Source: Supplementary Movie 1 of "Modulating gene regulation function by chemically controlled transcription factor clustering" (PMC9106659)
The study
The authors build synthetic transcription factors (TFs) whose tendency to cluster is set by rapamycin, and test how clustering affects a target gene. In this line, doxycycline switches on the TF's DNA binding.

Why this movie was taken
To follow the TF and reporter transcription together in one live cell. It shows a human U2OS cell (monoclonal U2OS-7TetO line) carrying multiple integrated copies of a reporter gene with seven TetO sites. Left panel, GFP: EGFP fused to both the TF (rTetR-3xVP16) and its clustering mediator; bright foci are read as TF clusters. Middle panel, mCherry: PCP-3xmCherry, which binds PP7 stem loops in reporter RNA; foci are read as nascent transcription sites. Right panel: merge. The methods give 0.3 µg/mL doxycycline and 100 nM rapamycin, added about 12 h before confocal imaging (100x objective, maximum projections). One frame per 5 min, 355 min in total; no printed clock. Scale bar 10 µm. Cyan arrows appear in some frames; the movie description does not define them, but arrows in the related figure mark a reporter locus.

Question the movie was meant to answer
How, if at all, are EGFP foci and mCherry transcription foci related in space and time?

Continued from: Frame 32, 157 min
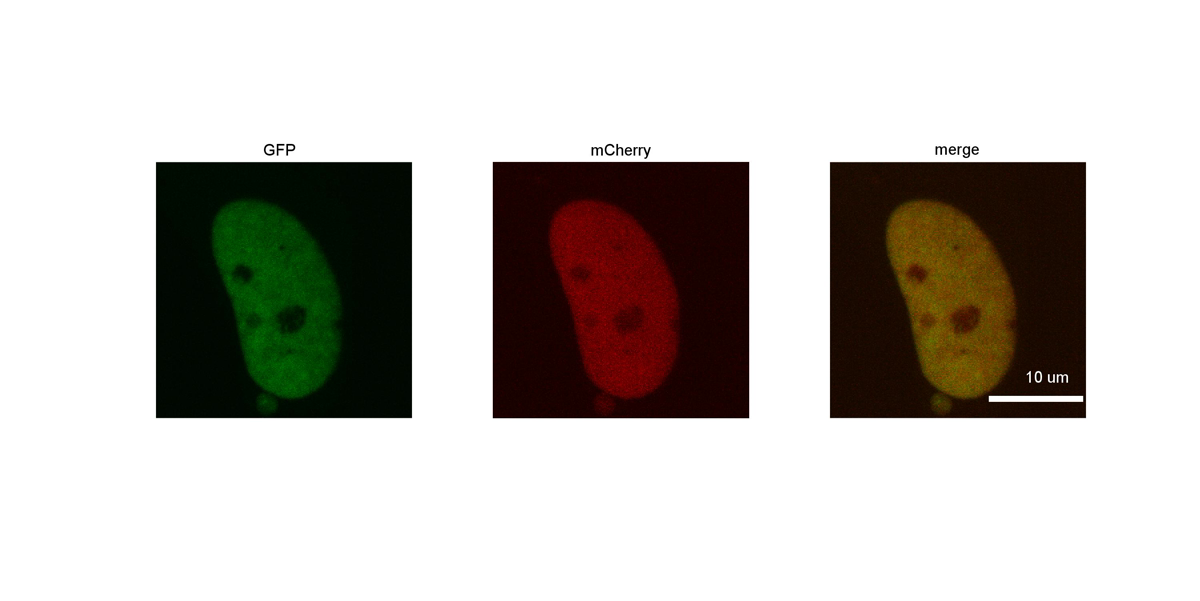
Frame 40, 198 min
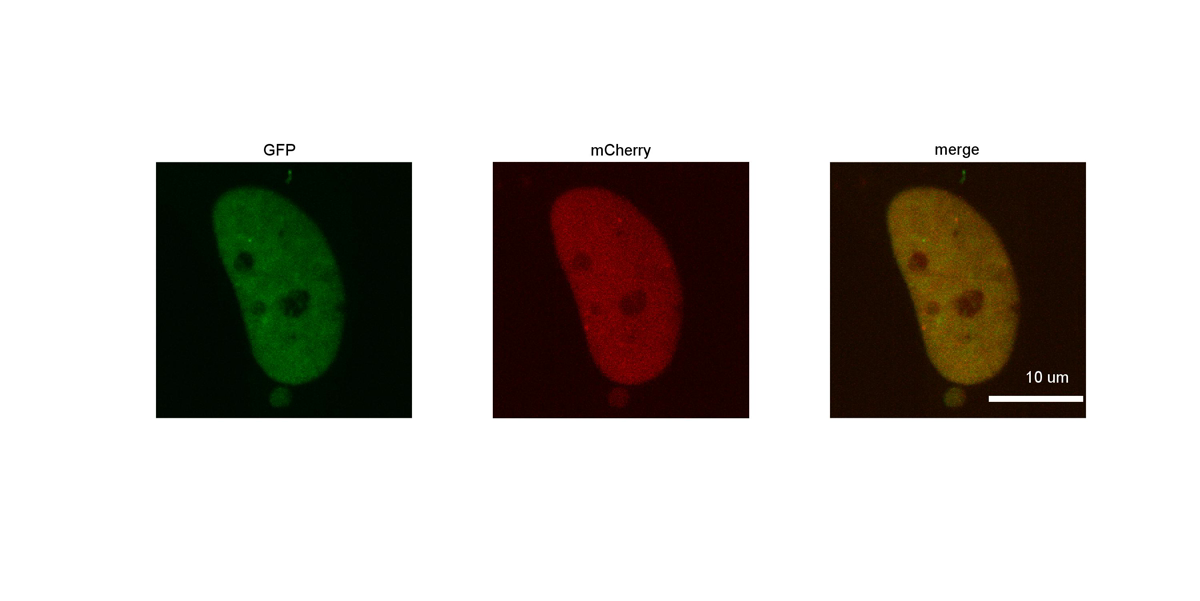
Transcription resumes after the lull at 157 min and again passes between reporter copies, and several of them now carry a weak EGFP spot as they fire. At 162 min PCP-3xmCherry marks the edge locus's lower partner with faint EGFP on it, while a much brighter EGFP focus lies roughly 2 µm away without PCP.

The upper reporter holds PCP at 172 min, perhaps with a trace of EGFP, and the opposite-edge copy fires clearly at 178 with a weak spot. At 183 min the edge locus and its partner are resolved as two PCP foci about 1 µm apart; at 188 the partner is stronger and again has weak EGFP. PCP then strongly marks the upper tip at 193 min, with a distinct small EGFP focus on it, and the edge locus fires too. By 198 the brightest PCP focus is the partner's, and the upper reporter is visible.

The brightest EGFP focus at 183 min, near the upper pole, lacks PCP and is gone by 188. Another cluster recurs below the small nucleolus, compact at 167 and 188 min, at the place where one stood from 36 to 61 min; at 188 it is about 1 µm from the firing partner. Faint activator therefore accompanies firing loci, while the bright clusters stand beside or away from them.

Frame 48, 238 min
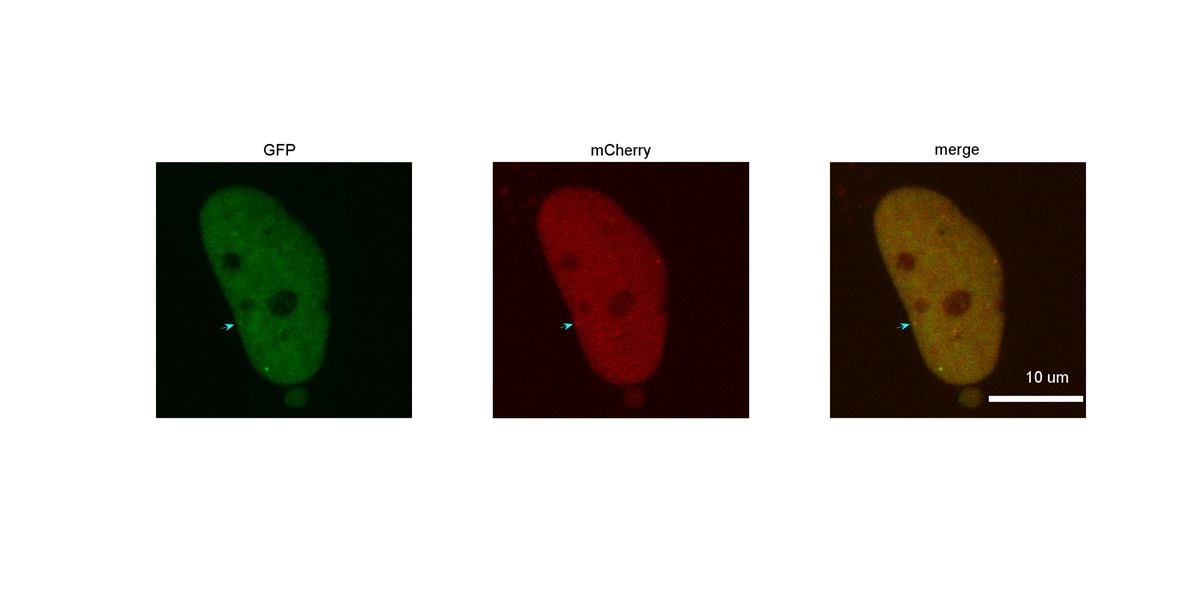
A TF cluster now sits on one of the paired reporters before and during its firing. The partner below the edge locus holds PCP at 203 and, more clearly, 213 min, when a bright EGFP focus lies about 1 µm away. At 218 min that focus is gone and a compact one sits on the partner itself, with PCP near background. Either a cluster reached the locus or a new one assembled there. EGFP dims but stays at the partner through 238 min, while PCP is faint at 223, strong at 228, lost at 233 and back at 238. This fits TF held at a gene that fires in repeated bursts: EGFP precedes the 228 min burst, but PCP had been present before EGFP arrived, so it is not a clean first cause. The edge locus joins in at 228 and 233 min.

An EGFP focus near the lower end behaves differently. It is faint at 213 and 218 min, bright from 223 and brightest at 233, and no PCP joins it. TF and mediator may be accumulating at one binding site, though a cluster rising into focus would look similar. Gathering activator here does not visibly start transcription.

Elsewhere the upper tip fires at 203 and 218 min, PCP faintly marks the upper site and another beside it at 218, and the opposite-edge copy holds PCP at 233 and 238 with little EGFP. Several mCherry specks outside the nucleus, possibly vesicles or aggregates, show that not every such spot is nascent RNA.

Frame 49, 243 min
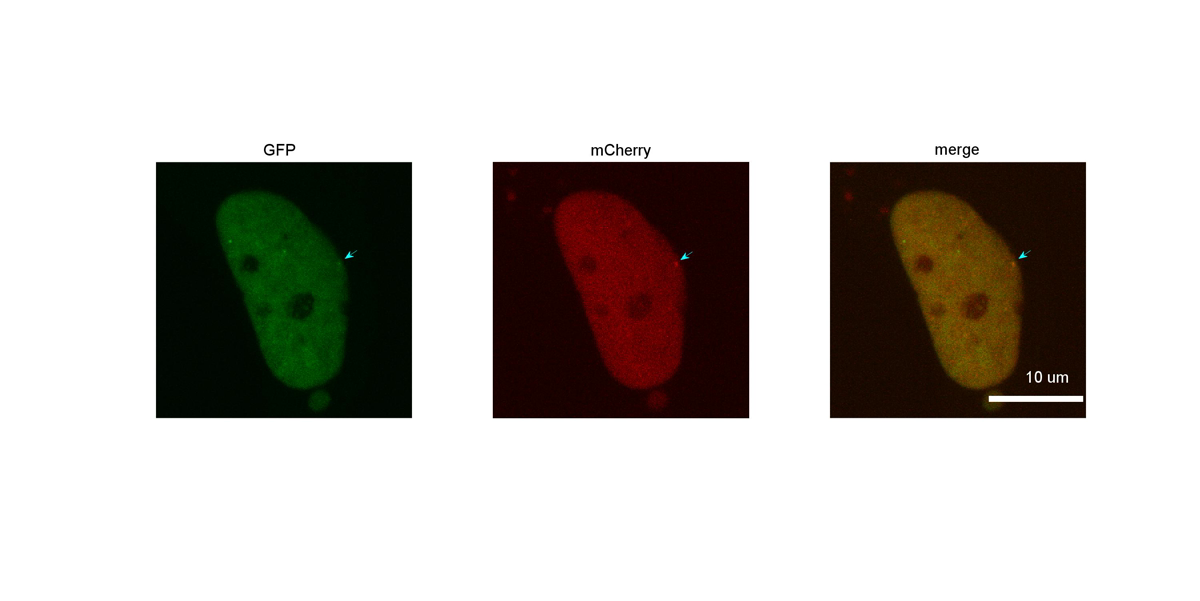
The opposite-edge reporter is still transcribing, or has refired. PCP-3xmCherry has marked it at 233, 238 and now 243 min, and its focus keeps its place at the nuclear rim even though the nucleus has drifted about 2 µm. This resembles its earlier run from 91 to 106 min, so this copy can probably stay active for 10 min or more, with new polymerases replacing those that finish. A weak EGFP spot now coincides with the PCP focus, much fainter than the clusters elsewhere, so the locus probably holds a modest amount of activator as it fires.

The PCP focus at the partner reporter near the small nucleolus is no longer clear, which fits a short burst ending there. The lower-end TF cluster that had brightened since 213 min is also indistinct now, having faded within 5 min; it may have dissolved or left the imaged depth. Small EGFP foci are clearer in the upper nucleus, without PCP. The opposite-edge reporter keeps firing despite these changes, so the bright clusters still look uncoupled from its output.

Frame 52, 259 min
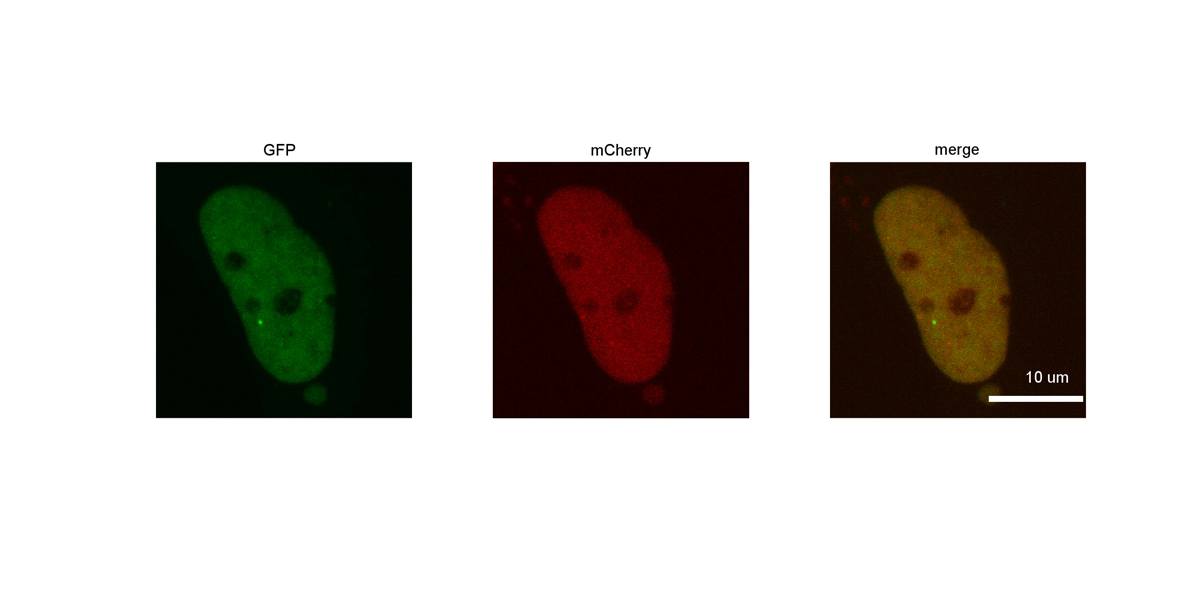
A TF cluster has grown within about 1 to 1.5 µm of the paired reporters without clearly raising their output. At 248 min several copies fire together: PCP-3xmCherry marks the edge locus's lower partner most strongly, and the upper site, the lower reporter and a site level with the large nucleolus more weakly, while the opposite-edge copy falls silent. EGFP is then only a weak patch below the small nucleolus. It gathers there into a bright focus by 254 and a compact one by 259 min, keeping its place relative to that nucleolus. Clusters stood at the same place at 36 to 61, 167 and 188 min, which favours TF and mediator building up on one chromatin site over a roaming particle.

The partner's PCP is gone at 254, so the cluster brightened after the burst seen beside it. At 259 one of the pair, probably the edge locus, has a clear PCP focus with at most a trace of EGFP, about 1.5 µm from the bright cluster. The cluster might help a neighbour fire, or sit on a separate, silent TetO site; one such coincidence cannot decide. The upper reporter lasts from 248 to 254 min, and the lower one stays weakly visible through 259, neither with a comparable cluster.

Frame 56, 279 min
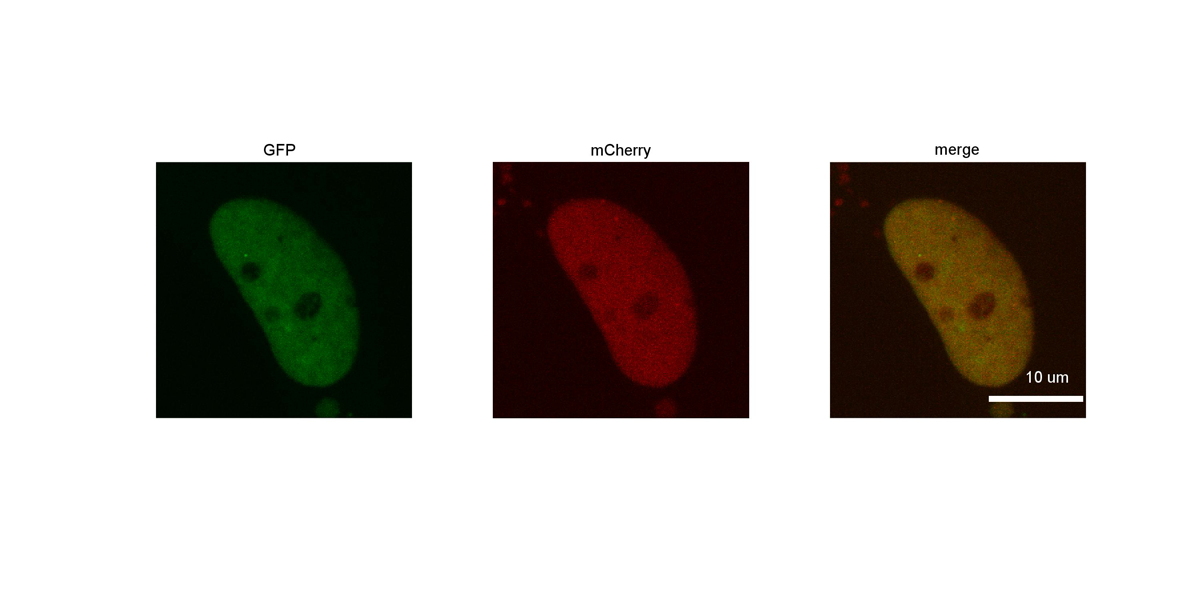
Transcription shifts between reporter copies while a TF cluster flickers in place. Below the small nucleolus, EGFP spreads and dims at 264 min, is compact again at 269, and is only weak by 274 to 279, always in nearly the same position relative to that nucleolus. This fits TF and mediator repeatedly condensing and loosening on one chromatin site, though movement in depth would look similar. The lower reporter, roughly 2 to 2.5 µm away, keeps a faint PCP-3xmCherry focus at 264 and 269, so its firing does not follow the cluster.

At 264 min PCP marks a site between the small dark area and the upper nucleolus, about 2 µm to the side of the usual upper reporter and probably the copy seen beside it at 218 min. A small EGFP focus sits directly on it, and at 269 EGFP is still faintly there as PCP fades, possibly activator lingering as RNA leaves. By 274 PCP instead marks the usual upper reporter and, most strongly, the upper tip; both persist more weakly at 279. One of the paired reporters shows weak PCP at 274 with a trace of EGFP. Bright EGFP foci appearing near the upper nucleolus at 274 lack PCP, and one remains at 279.

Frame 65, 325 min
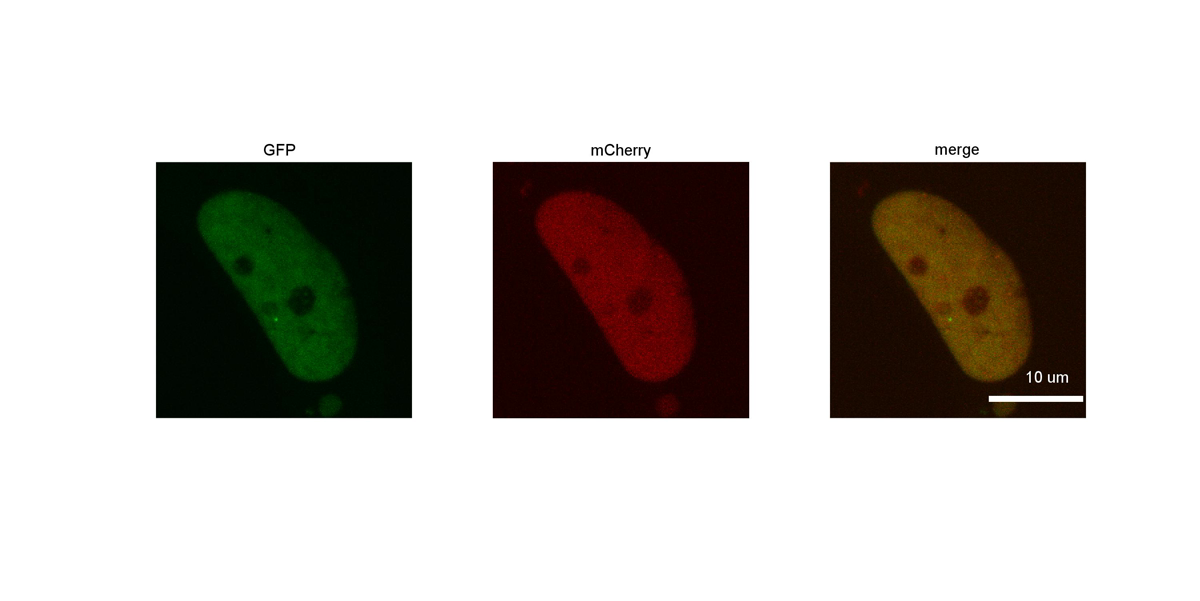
The TF cluster below the small nucleolus has reassembled at nearly the same place. EGFP is bright there from 284 to 294 min, is only weak or diffuse from 299 to 314, and is compact again by 320 to 325. Its repeated return strengthens the case for TF and mediator re-condensing on an anchored chromatin site. Small EGFP foci are visible in the upper half of the nucleus at 309 and 314 while this one is missing or weak, which argues against a uniform focus shift, though tilting of the nucleus remains possible.

Reporter output does not follow the cluster. PCP-3xmCherry marks the upper reporter at 284 and 289, and a faint lower-reporter signal at 284 lies about 2 µm from the bright cluster. The paired reporters beside the small nucleolus are faintly active at 289, while the cluster is bright, and then at 299 and 304 when it is not compact; the partner is strongest at 304. That PCP is lost by 309 and weakly back at 314, so these bursts are short. Weak EGFP accompanies the pair at 299 and 304. At 325 the restored cluster still lacks a clear PCP partner; only a faint possible speck lies near the opposite edge.

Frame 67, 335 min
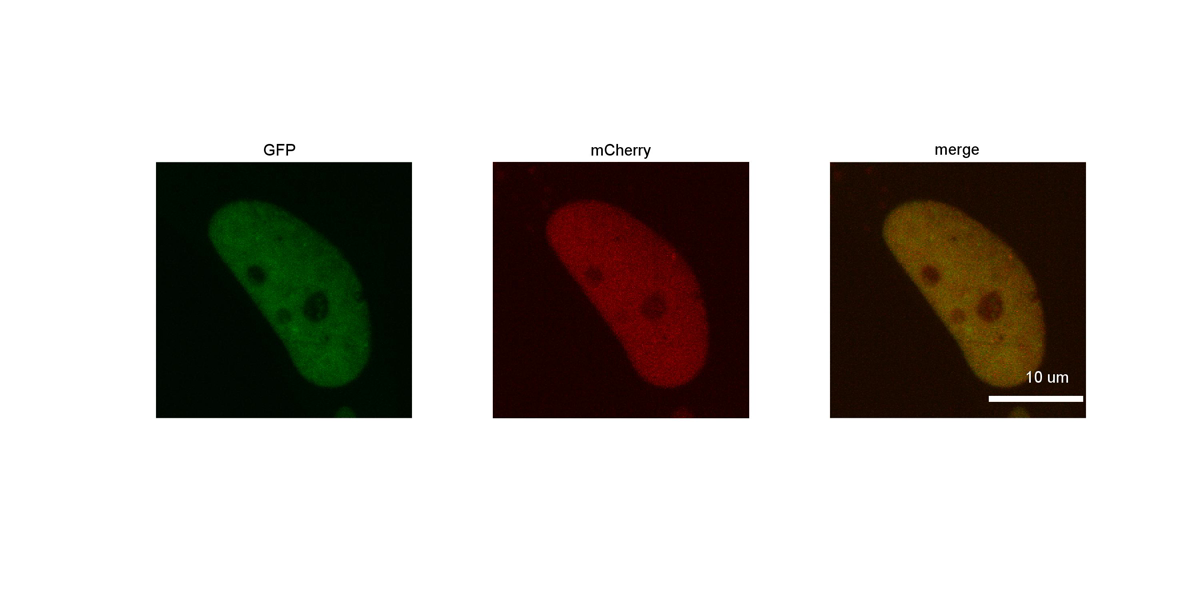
The TF cluster below the small nucleolus is loosening again while a reporter elsewhere switches on. The compact EGFP focus at 325 min is still there, dimmer, at 330, and by 335 only a weak, spread patch remains in roughly the same place. TF and mediator are probably dispersing from an anchored chromatin site, as at 264 min, though movement in depth could also blur the focus. A faint PCP-3xmCherry focus, probably the partner reporter, lies a little under 1 µm from the cluster at 330, close but not on it, and is unclear at 335.

On the opposite edge, PCP forms a clear focus at 335 min. It matches the faint speck of 325 once nuclear drift is allowed for, so that speck was probably real transcription; at 330 it is not distinct. This copy again has no obvious EGFP cluster. A faint PCP speck at the upper rim at 325 and 330 is lost by 335, which may be a short burst at the tip reporter, but mobile mCherry specks just outside the nucleus make that less certain.

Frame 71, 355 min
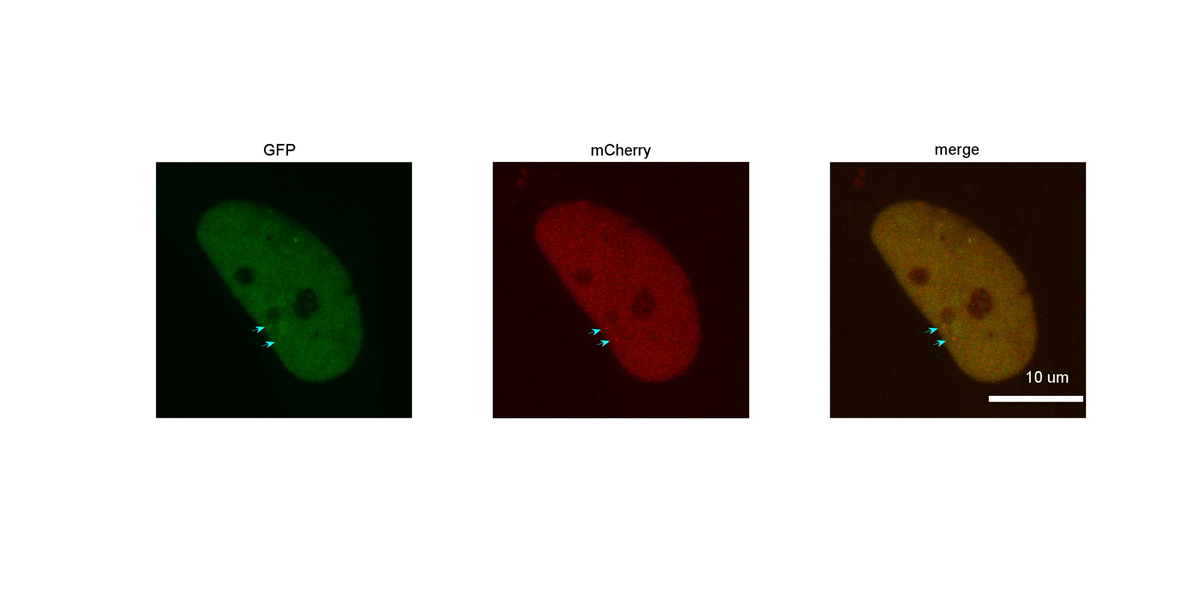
The paired reporters beside the small nucleolus switch on again as the movie ends. PCP-3xmCherry marks both at 355 min, the edge locus and its partner, roughly 1.7 µm apart. A faint trace at the edge locus at 350 may be an early start. Weak EGFP lies around the pair, but no compact cluster clearly overlaps either focus, and the anchored cluster below the nucleolus has not visibly re-formed. The opposite-edge copy, unclear at 340 min, fires at 345 and is lost by 350, so it probably burst twice within about 15 min. Meanwhile an EGFP focus near the upper nucleus, where one also stood from 299 to 314, is bright at 345 and persists to 355 without PCP, about 3.5 µm from that copy.

Over the whole movie, several reporters fire repeatedly, while bright TF clusters come and go mostly elsewhere. Averaged over the clear PCP foci, however, a firing locus holds about 10% more EGFP than the nucleoplasm around it, and the same places show almost none of this 15 min or more before or after. A little activator therefore gathers at a gene as it fires, too faint to see reliably at single loci. A bright cluster appears neither necessary nor sufficient for a visible burst; weak, brief enrichment is the commoner partner.

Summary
Doxycycline lets rTetR-3xVP16 bind the reporter's TetO sites, and rapamycin links it to the clustering mediator. Activator can then gather at DNA, while PCP-3xmCherry marks nascent reporter RNA. Both proteins remained mostly diffuse in the nucleoplasm throughout. Against this pool, several reporter copies switched on and off independently, recognisable by their places relative to nucleoli and the nuclear edge. The edge locus fired at 10–15 min, from 96 to 122 with one weak frame, and at 132, 142–152, 193 and 228–233. Its partner, about 2 µm below, had its own schedule: 15–30, 51–61, 71, 86, 178–188, 198, 213, 228, 238, 248 and 304 min. The opposite-edge copy had longer runs, at 91–106 and 233–243 min. Bright TF clusters followed a different course. The lower cluster was bright at 0–41, 71–76, 91 and 106 min. Another, below the small nucleolus, came and went at one place from 36 min to about 335. Neither showed a clear PCP partner. At 157 min no distinct foci of either kind remained, although nuclear outline and nucleoli stayed sharp.

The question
The movie answers this partly, and brightness matters. None of the 48 brightest EGFP foci in the nucleus lay on a PCP focus, but 8 of 119 weaker ones did (7%, against about 0.5% by chance). Averaged over 63 clear PCP foci, firing loci held about 11% more EGFP than their surroundings, against about 1% at the same places 15 to 30 min earlier or later. The enrichment was about 6% one frame before and 4% one frame after, so both signals rise and fall within roughly 5 min and their order is unresolved. The EGFP-poor, PCP-rich neighbouring nucleus makes bleed-through an unlikely cause. Two single loci show more: the lower reporter, with EGFP and PCP together at 127 min and EGFP again at 137–142, and the edge locus's partner, where EGFP settled at 218 min and stayed to 238 while PCP came and went. Other bursts had little EGFP, as at 86 and 117 min. A bright cluster is therefore neither necessary nor sufficient for a visible burst, but a little activator usually accompanies one. In Drosophila embryos, Dorsal hubs are likewise enriched at target genes without predicting their bursts [PMC13651869]. This is one cell with no unclustered control, so the movie cannot say what clustering itself adds.

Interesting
First, the cluster below the small nucleolus returned to within about 1 µm of the same place (36–61, 81, 167, 188, 213, 254–330 min). TF and mediator may repeatedly condense on one silent TetO array or another chromatin site. I am fairly sure of the location, less sure of the cycling, since movement in depth could mimic it. Faster 3D imaging with a DNA label on the reporter would test both.

Second, the paired reporters beside the small nucleolus, about 1–2.5 µm apart, sometimes fired together (15, 96, 183, 228, 355 min) and sometimes singly, and the upper site split into two foci about 0.5 µm apart at 142 and 152 min. The pair are probably separate integrations; the closer doublet could be replicated sister copies. That the pair is two sites is very likely; coordination is speculative. DNA FISH, a cell-cycle marker and burst cross-correlation over many cells would help.

Third, the small body beside the nucleus held EGFP and PCP, and an EGFP focus recurred there from 0 to about 147 min. It may be a micronucleus carrying TetO DNA. Confidence is low; DNA and lamin staining with reporter FISH would show whether it does.

